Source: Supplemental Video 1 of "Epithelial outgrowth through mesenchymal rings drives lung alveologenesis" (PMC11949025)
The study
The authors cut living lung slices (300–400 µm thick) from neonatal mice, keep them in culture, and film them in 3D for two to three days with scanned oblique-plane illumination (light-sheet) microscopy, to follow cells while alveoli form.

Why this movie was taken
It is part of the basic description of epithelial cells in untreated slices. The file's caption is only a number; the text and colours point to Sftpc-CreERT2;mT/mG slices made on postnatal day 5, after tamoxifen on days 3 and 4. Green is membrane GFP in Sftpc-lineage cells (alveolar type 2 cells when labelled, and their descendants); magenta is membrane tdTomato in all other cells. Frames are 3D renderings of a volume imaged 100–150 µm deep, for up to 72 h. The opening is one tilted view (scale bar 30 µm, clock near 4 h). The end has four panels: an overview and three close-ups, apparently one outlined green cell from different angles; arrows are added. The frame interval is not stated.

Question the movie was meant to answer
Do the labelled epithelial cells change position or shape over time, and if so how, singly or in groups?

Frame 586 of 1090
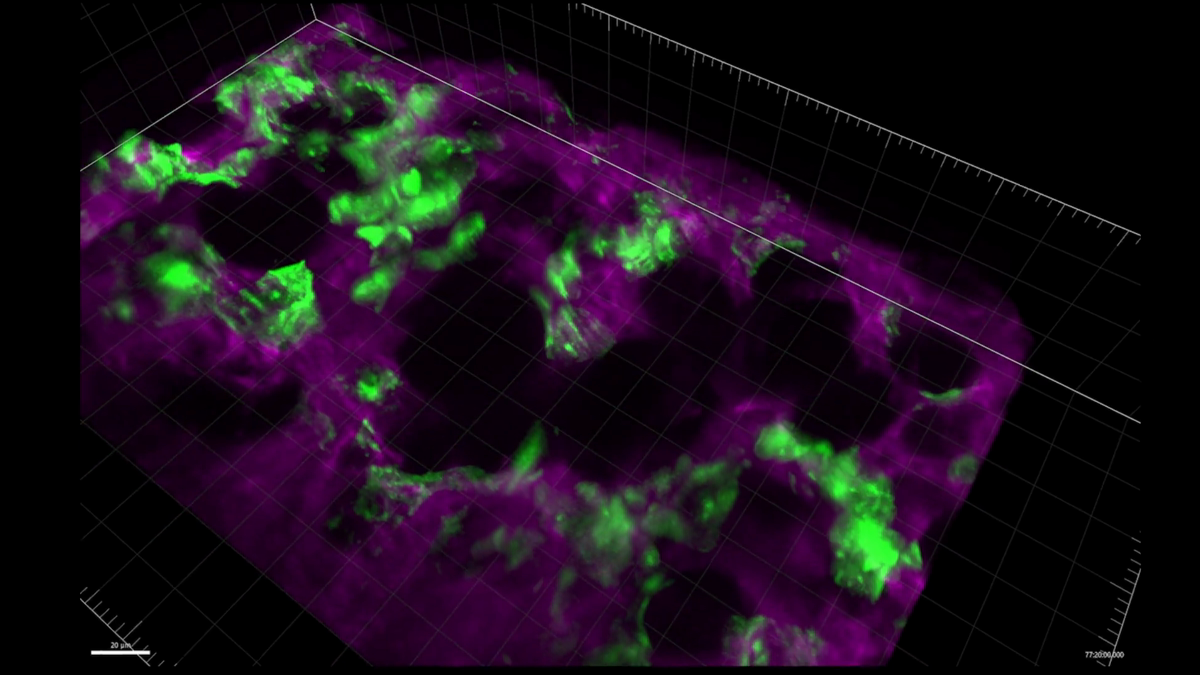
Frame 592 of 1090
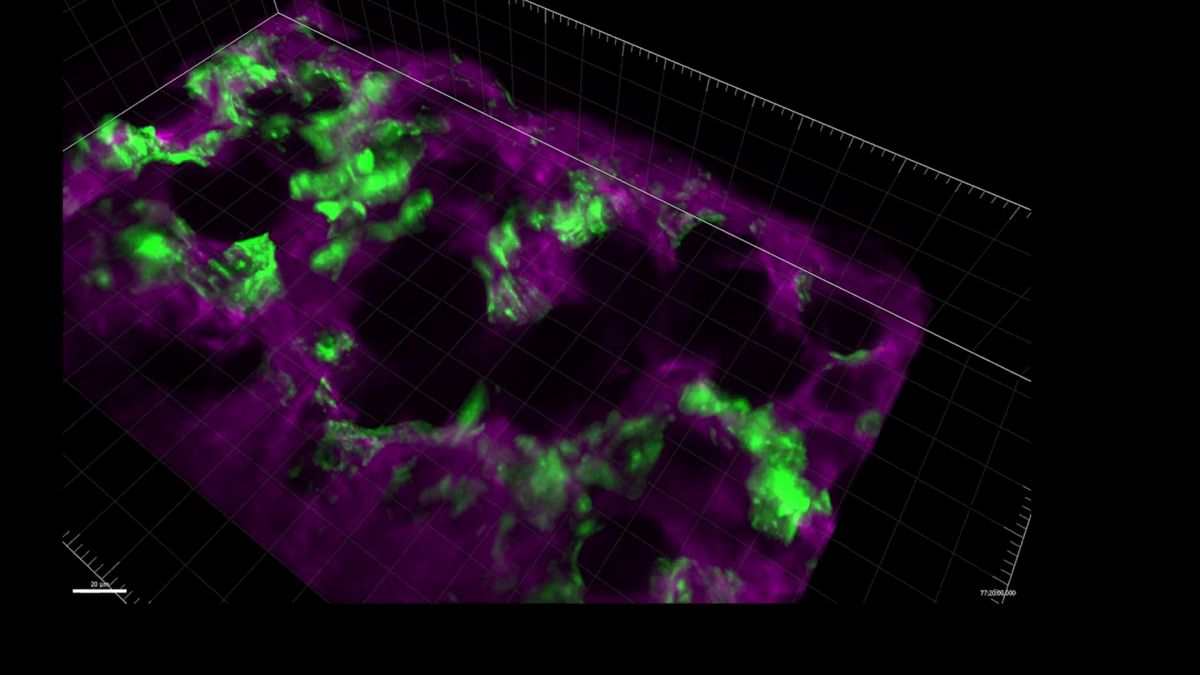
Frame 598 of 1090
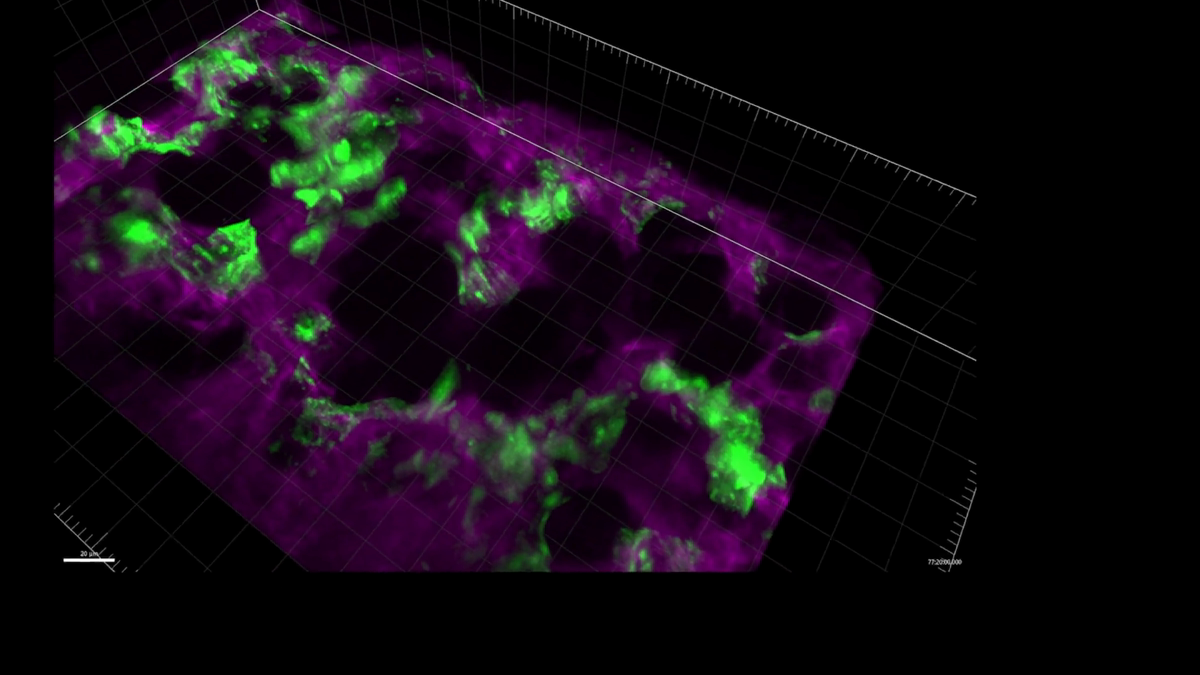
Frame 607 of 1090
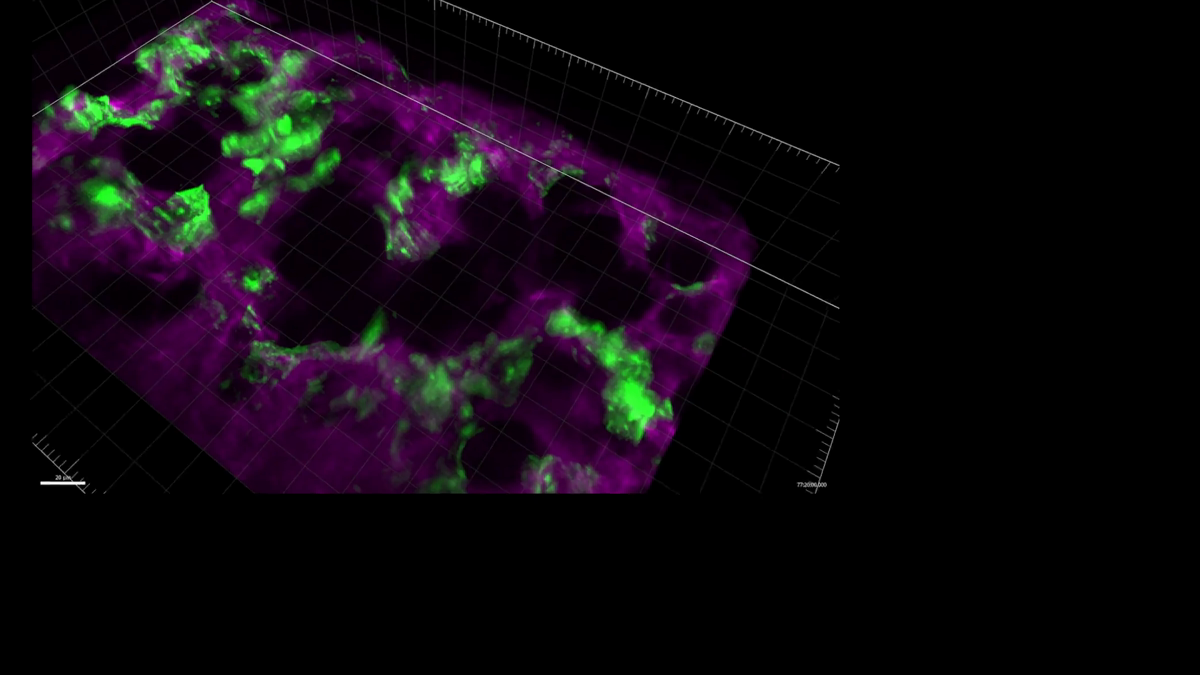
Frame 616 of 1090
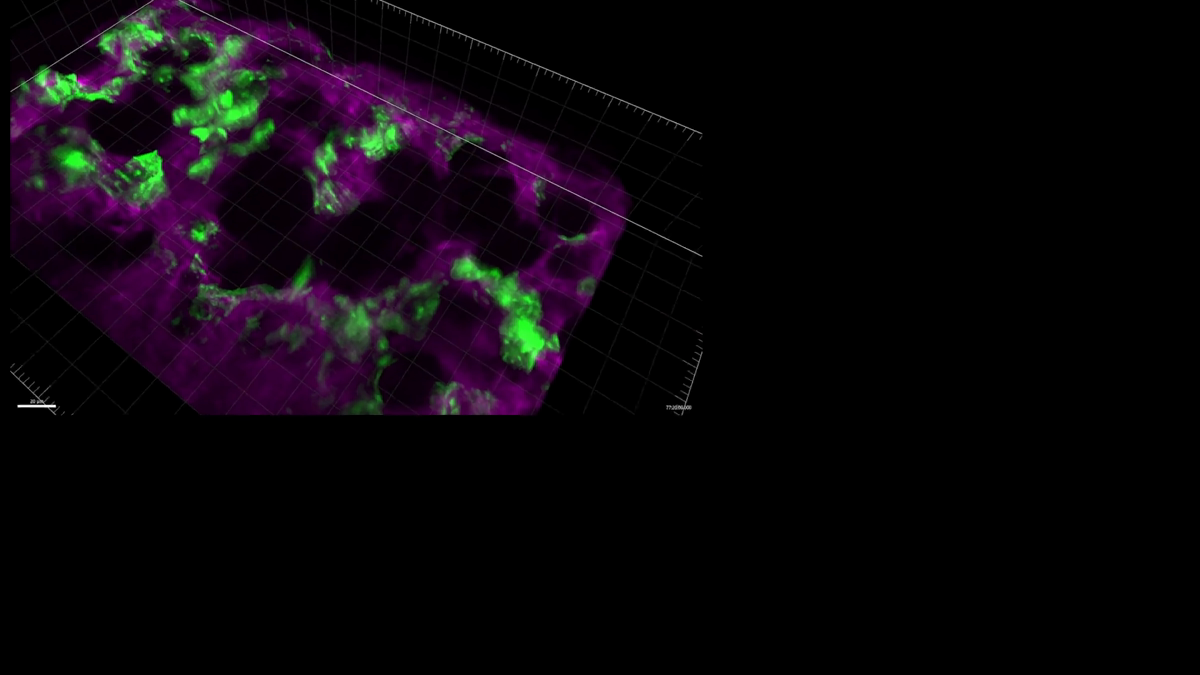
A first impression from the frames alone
A long, thin GFP-positive lining appears late where bulky lineage cells had been. Seen: the region beneath the larger central airspace holds an irregular cluster, a chain and a textured group up to about frame 494. By frames 556-586 it shows a narrow GFP line following the lumen edge as far as the base of the spike, with little bulky GFP behind it. Established: AT2 cells can give rise to very thin type 1 cells that line airspaces. Inference: several lineage cells may have flattened together along one wall, a more extreme change than in the outlined cell. A wall cut edge-on after a depth shift, or loss of the bulky cells, could look similar.

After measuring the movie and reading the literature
Thin airspace lining is a composite of pieces
In one wall of one filmed mouse lung slice, a thin green edge appears late, but a second angle shows it is several pieces with a textured green cluster still beside it and about half the local green signal gone, so the film does not show that a row of bulky cells flattened together.

First, the limits: one wall in one slice was examined, no independent movie repeats it, and the tests that would settle cause (raw-stack tracking, axial shift, nuclei, AT1/AT2 stain) cannot be run on rendered frames.

In neonatal lung, type 2 cells can flatten into thin type 1 cells that line airspaces. The first reader saw a thin GFP line at the end of this movie and suggested that several bulky lineage cells had flattened together.

The line is real. At the last volume (77:20) GFP runs almost unbroken for about 48 um from an older cluster to a green spike. Its middle is 2.1-3.4 um wide in 10 of 10 columns at frames 547-555, against 9.8-18.6 um in 4 of 4 rounded cells. It is no thinner by 571 (2.7-5.5 um, 3 of 5 columns). Frames 586-607 are a held image being shrunk; the event spans about frames 535-571, 69-77 h.

It does not look like simple conversion. A crescent beside the spike is present from about frame 499; the gap to its left gains GFP later, in 2 of 2 measurable columns. The one bright cell just above the wall shrinks away instead of spreading. GFP area in the region falls from frame 411 onwards and halves between 483 and 571, while tdTomato there is steady and GFP elsewhere rises. Edge-on flattening could shrink projected area, but the loss also appears from the side, 429 to 224 um2.

That side view is Supplemental Video 2. There the wall is a set of pieces, with a textured cluster still beside and below the crescent. Figure 2B at 72 h shows a dark space between cluster and crescent, though that is before the gap had filled.

My best reading (about 50%) is a composite: thin lineage pieces on the wall, made conspicuous as bulky material in front disappears. Loss out of the imaged depth is a serious rival (30%): data edges shift late and the authors corrected drift. Yet tdTomato barely falls, which speaks against it. Death or shedding (10%) and collective flattening (10%) remain possible. Against my own reading, the kymograph showed no clean spreading front, so the GFP gain could be wall moving into view.

The biology is already in the source paper: round-to-flat transitions, groups that cluster, balloon and flatten, PDPN gain. Akram 2019 described cells extending along alveolar walls. What is left is a caution about this one wall: a thin late lining does not show that the bulky cells there became it.

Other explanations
A. Depth loss or edge-on view alone (about 30%). For: the 1 bright cell shrinks to a flat-topped remnant as a nearby septum fades; data edges move inward late (main 169 to 188 px, about 6 um, frames 495-559; SV2 about 609 to 557 px, noisy); authors shift volumes for drift; GFP halves in both angles. Against: tdTomato in the same regions hardly changes (43-46 in SV1; 53.5 to 49.9 in SV2), ROI lateral motion is about 4 px, and the lower cluster stays. Axial shift untested.
B. Several bulky cells flattened together, as proposed (about 10%). For: thin edge, and the paper reports group flattening; membrane thinning could push label below threshold. Against: pieces differ in age, a cluster remains, 1 of 1 bright cell fades rather than spreads, GFP area and mean both fall.
C. Death, shedding or movement away of the bright cell, exposing the wall (about 10%). For: gradual shrinkage and dimming over about 10 h with steady tdTomato. Against: no clear debris trail; no death marker. Not separable from A.

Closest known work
Nearest opened: PMC11949025 (source; passages, Methods, figures 2 and 3): same slice and lineage; single-cell and group flattening into thin lining already reported; differs only in not describing this wall. Next: PMC6414680 (Akram 2019; passages opened): 'cell extension' along an alveolar wall in live P3-P4 slices, mean 1.29 um/h over 16 h, 4 events in 12 fields, plus an EpCAM+ cell; same: thin extension along a wall; differs: single cell, no Sftpc lineage. PMC7217702 (not opened, search opening only): epithelial cell-shape change in alveologenesis. Left as new: only the piecemeal look and local GFP loss at 1 wall, cause unknown.

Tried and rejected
Global bleaching: rejected, GFP outside the ROI rises. Splice or jump: none between 495 and 571; large steps at 345 and 585. Kymograph of a fixed band: wall moves through the band; no clean front or speed, so it does not support spreading. Bright-cell area after 549: tracker caught other objects. FWHM: some columns failed (negative or wrong peak), including 2 of 5 middle columns at 571. Data-edge tracking: shows a shift, noisy in SV2, cannot tell lateral from axial. Not possible here: raw-stack tracking, axial shift, cell counts, marker stain.

